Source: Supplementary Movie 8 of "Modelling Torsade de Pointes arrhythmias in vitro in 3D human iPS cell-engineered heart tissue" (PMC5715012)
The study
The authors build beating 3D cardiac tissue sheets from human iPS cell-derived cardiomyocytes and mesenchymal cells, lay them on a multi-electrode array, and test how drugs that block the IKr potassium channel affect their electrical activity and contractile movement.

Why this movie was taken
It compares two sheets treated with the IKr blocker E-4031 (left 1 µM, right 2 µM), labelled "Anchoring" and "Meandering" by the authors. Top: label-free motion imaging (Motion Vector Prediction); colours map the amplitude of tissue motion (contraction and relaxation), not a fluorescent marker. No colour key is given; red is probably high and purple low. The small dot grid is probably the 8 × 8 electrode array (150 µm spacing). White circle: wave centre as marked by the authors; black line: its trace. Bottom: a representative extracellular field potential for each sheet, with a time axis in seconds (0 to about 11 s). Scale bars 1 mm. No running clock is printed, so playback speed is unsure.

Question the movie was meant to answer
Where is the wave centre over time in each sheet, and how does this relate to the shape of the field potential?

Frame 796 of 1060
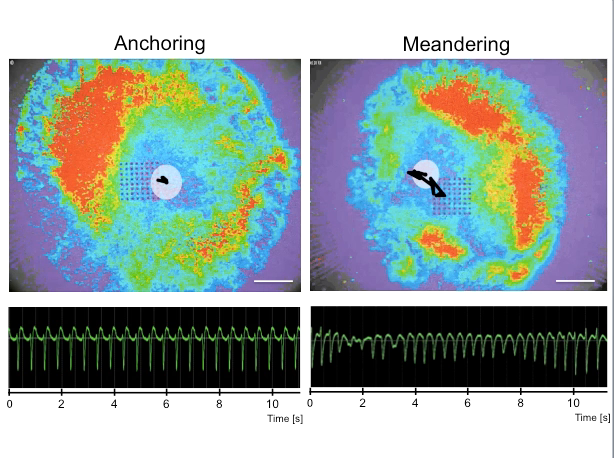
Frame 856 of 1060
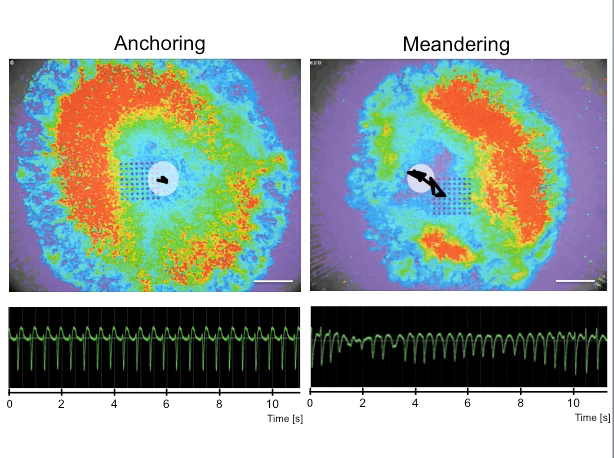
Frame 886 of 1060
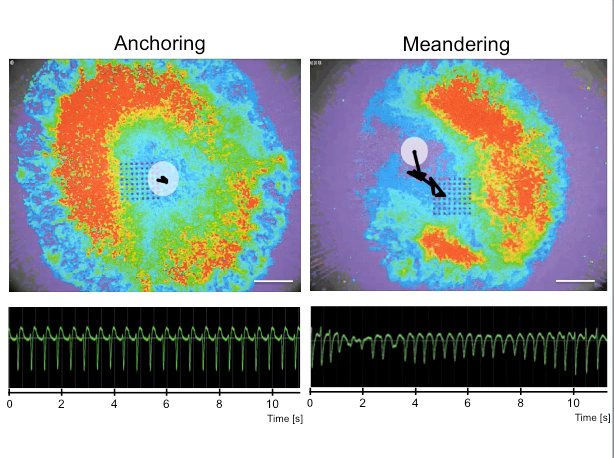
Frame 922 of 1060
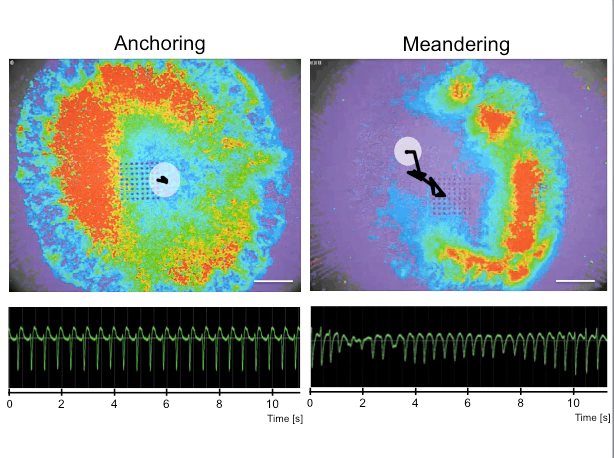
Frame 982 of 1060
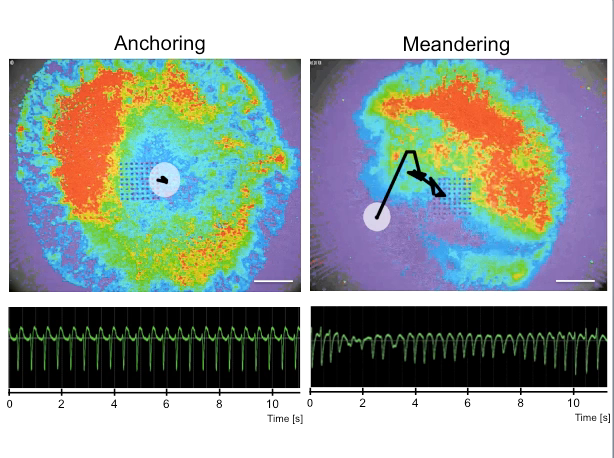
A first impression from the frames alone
Re-entry may have ended and restarted, so the last 1.9 mm jump may not join one core to itself. Seen: the weak strip on the near rim, present in many earlier maps, disappears at 863. By 922 most of the sheet is still and only a rim band on the far side moves. At 982 motion fills the upper half, and its edge is a long, nearly straight line across the sheet that does not visibly wrap around the marked centre. The lower patch, strong in most earlier maps, is silent for the first time. Inference: the wave may have died out on the far side, followed by a new broad or focal beat; the marked centre would then be tissue not yet reached, not a spiral tip. The notes favour a delayed turn, which also fits the pause of about 0.55 s they report from Supplementary Movie 7. The new point is that the restart geometry looks broad-fronted and silencing began one map earlier beside the core.

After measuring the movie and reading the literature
Lurching heart wave pauses; a stop is unproven
In one drug-treated sheet of human heart cells, each of six sudden shifts of the circling beat came with about a quarter to a third of the sheet falling briefly still, but motion never ceased in the frames sampled, so a late turn is more likely than a stop and fresh start, though electrical continuity could not be tested.

The reader asked whether the circling contraction in the 'Meandering' sheet died and restarted before the last long jump of the marked centre. The decisive tests, electrical continuity and tip tracking through the pause, cannot be run here: one electrode is displayed and motion is sampled at 0.1 s. What follows is therefore evidence from motion.

The visible facts are mostly right: the near strip disappears, the left and centre fall quiet, and a broad oblique front follows. Movie 8 is a slide show of held maps; its last three are Movie 7 frames 3085, 3091 and 3097, about 0.1 s apart. The jump is drawn within one beat.

In Movie 7, the quiet fraction of the sheet has a median of 5%. It rises to 22-36% at 6 of 6 drifts listed by the authors. It is not unique to them: an unlisted peak at 9.2 s (26%) exceeds the 46.1 s event, and the first three seconds are often quieter. Strong whole-sheet motion follows 6 of 6 drifts but not 9.2 s. The longest nearby field-potential interval exceeds the 95th percentile in 4 of 6 and equals it in two; one 0.62 s interval has no comparable silence. This is one sheet: none of three independent movies shows a clear equivalent, and the anchoring sheet never exceeds 5%.

Did the wave stop? At all six events 64-78% of the sheet still moves, whereas Movies 5 and 10 contain complete stops. New motion touches moving tissue in 6 of 6, a weak test, and spreads from right or top towards the left in 5 of 6. That fits the stated counterclockwise rotation, but a planar beat from the upper right would look the same. The single opening beat after silence enters from the lower left, which argues against that source restarting the sheet. Motion also outlasts excitation, so still-moving tissue may be electrically silent. I put a delayed turn at about 65% and termination with a new beat at about 20%. Loss and re-formation of a core at the edge is not separable. The last circle lies in still tissue and should not be read as a measured tip.

The paper reports the drifts; I found no description of silence in the parts read. Drift to an edge is known. A side result: the field potential shown best matches 35-46 s of Movie 7, while the 8 of 18 maps that can be placed are from 49.9-51.6 s. Activation maps from all 64 electrodes over the six pauses would decide.

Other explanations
A. Re-entry ends and a new focal or broad beat restarts it (about 20%). FOR: long straight front at 981; a deep EFP beat within 0.7 s in 6 of 6 and strong whole-sheet motion follow; residual rim motion may be mechanical only; the recovery order fits a front from the upper right. AGAINST: no sampled frame is fully still at any of 6 events (contrast 1.0 in Movies 5 and 10); longest intervals stay within 1.9 median cycles; entry side differs from the single opening beat. Not excluded.
B. The core is lost at the edge and a new core forms from the same wave (a subset of the best reading, about 20%). FOR: near strip silenced first, core displaced left. The 1.9 mm segment would then join two cores. Motion cannot separate it from a core surviving at the edge.
C. The last circle is not a measured tip (about 60%; compatible with all of these). FOR: it sits in still tissue, 0.1 s after the previous mark; no tip-finding method was found in the text read. Not testable without the authors' procedure.
D. Display or splice artefact (under 5%). AGAINST: same maps in order in Movie 7, both threshold panels, six similar events.
E. Loss of visible motion without electrical pause (about 10%). FOR: EFP interval not above the 95th percentile in 2 of 6. AGAINST: above it in 4 of 6.

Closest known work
Nearest: PMC5715012 (source, opened): reports the same six events as drift; what remains new is that each comes with partial silence and strong motion afterwards, in this one sheet. PMC10604593 (review, passages opened): spirals drifting to a tissue boundary and terminating, mostly pacing-induced; same edge-drift idea, but driven and ending the wave. PMC10850789 (opened for keywords, no match): closed-loop iPSC tissue. Not opened, abstracts only: PMC7840178 (light-driven drift and termination, model), PMC6713330 (spontaneous termination in human cell models), PMC6195347 (dragging cores by light in rat monolayers). No match for silence at each drift step in six title/abstract searches, which is a thin search.

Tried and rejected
Stitched EFP: scroll steps missed, so intervals come from single strips. Sector spectra: dominated by slow change, no rotation frequency. Eight of 18 Movie 8 maps placed in Movie 7; the first four and six middle maps match no decoded frame, so the duration of the trace is unknown. Component counts not used as a singularity count because contraction and relaxation both show as positive speed. Movie 5 mask covered 7% of its box: used only to show that stops are detected. Withdrawn from the first version: that the six drifts are exactly the largest quiet peaks (9.2 s beats 46.1 s), that all six have exceptional EFP intervals (4 of 6), and that lengthening before the pause is common (clear in 1 of 6).

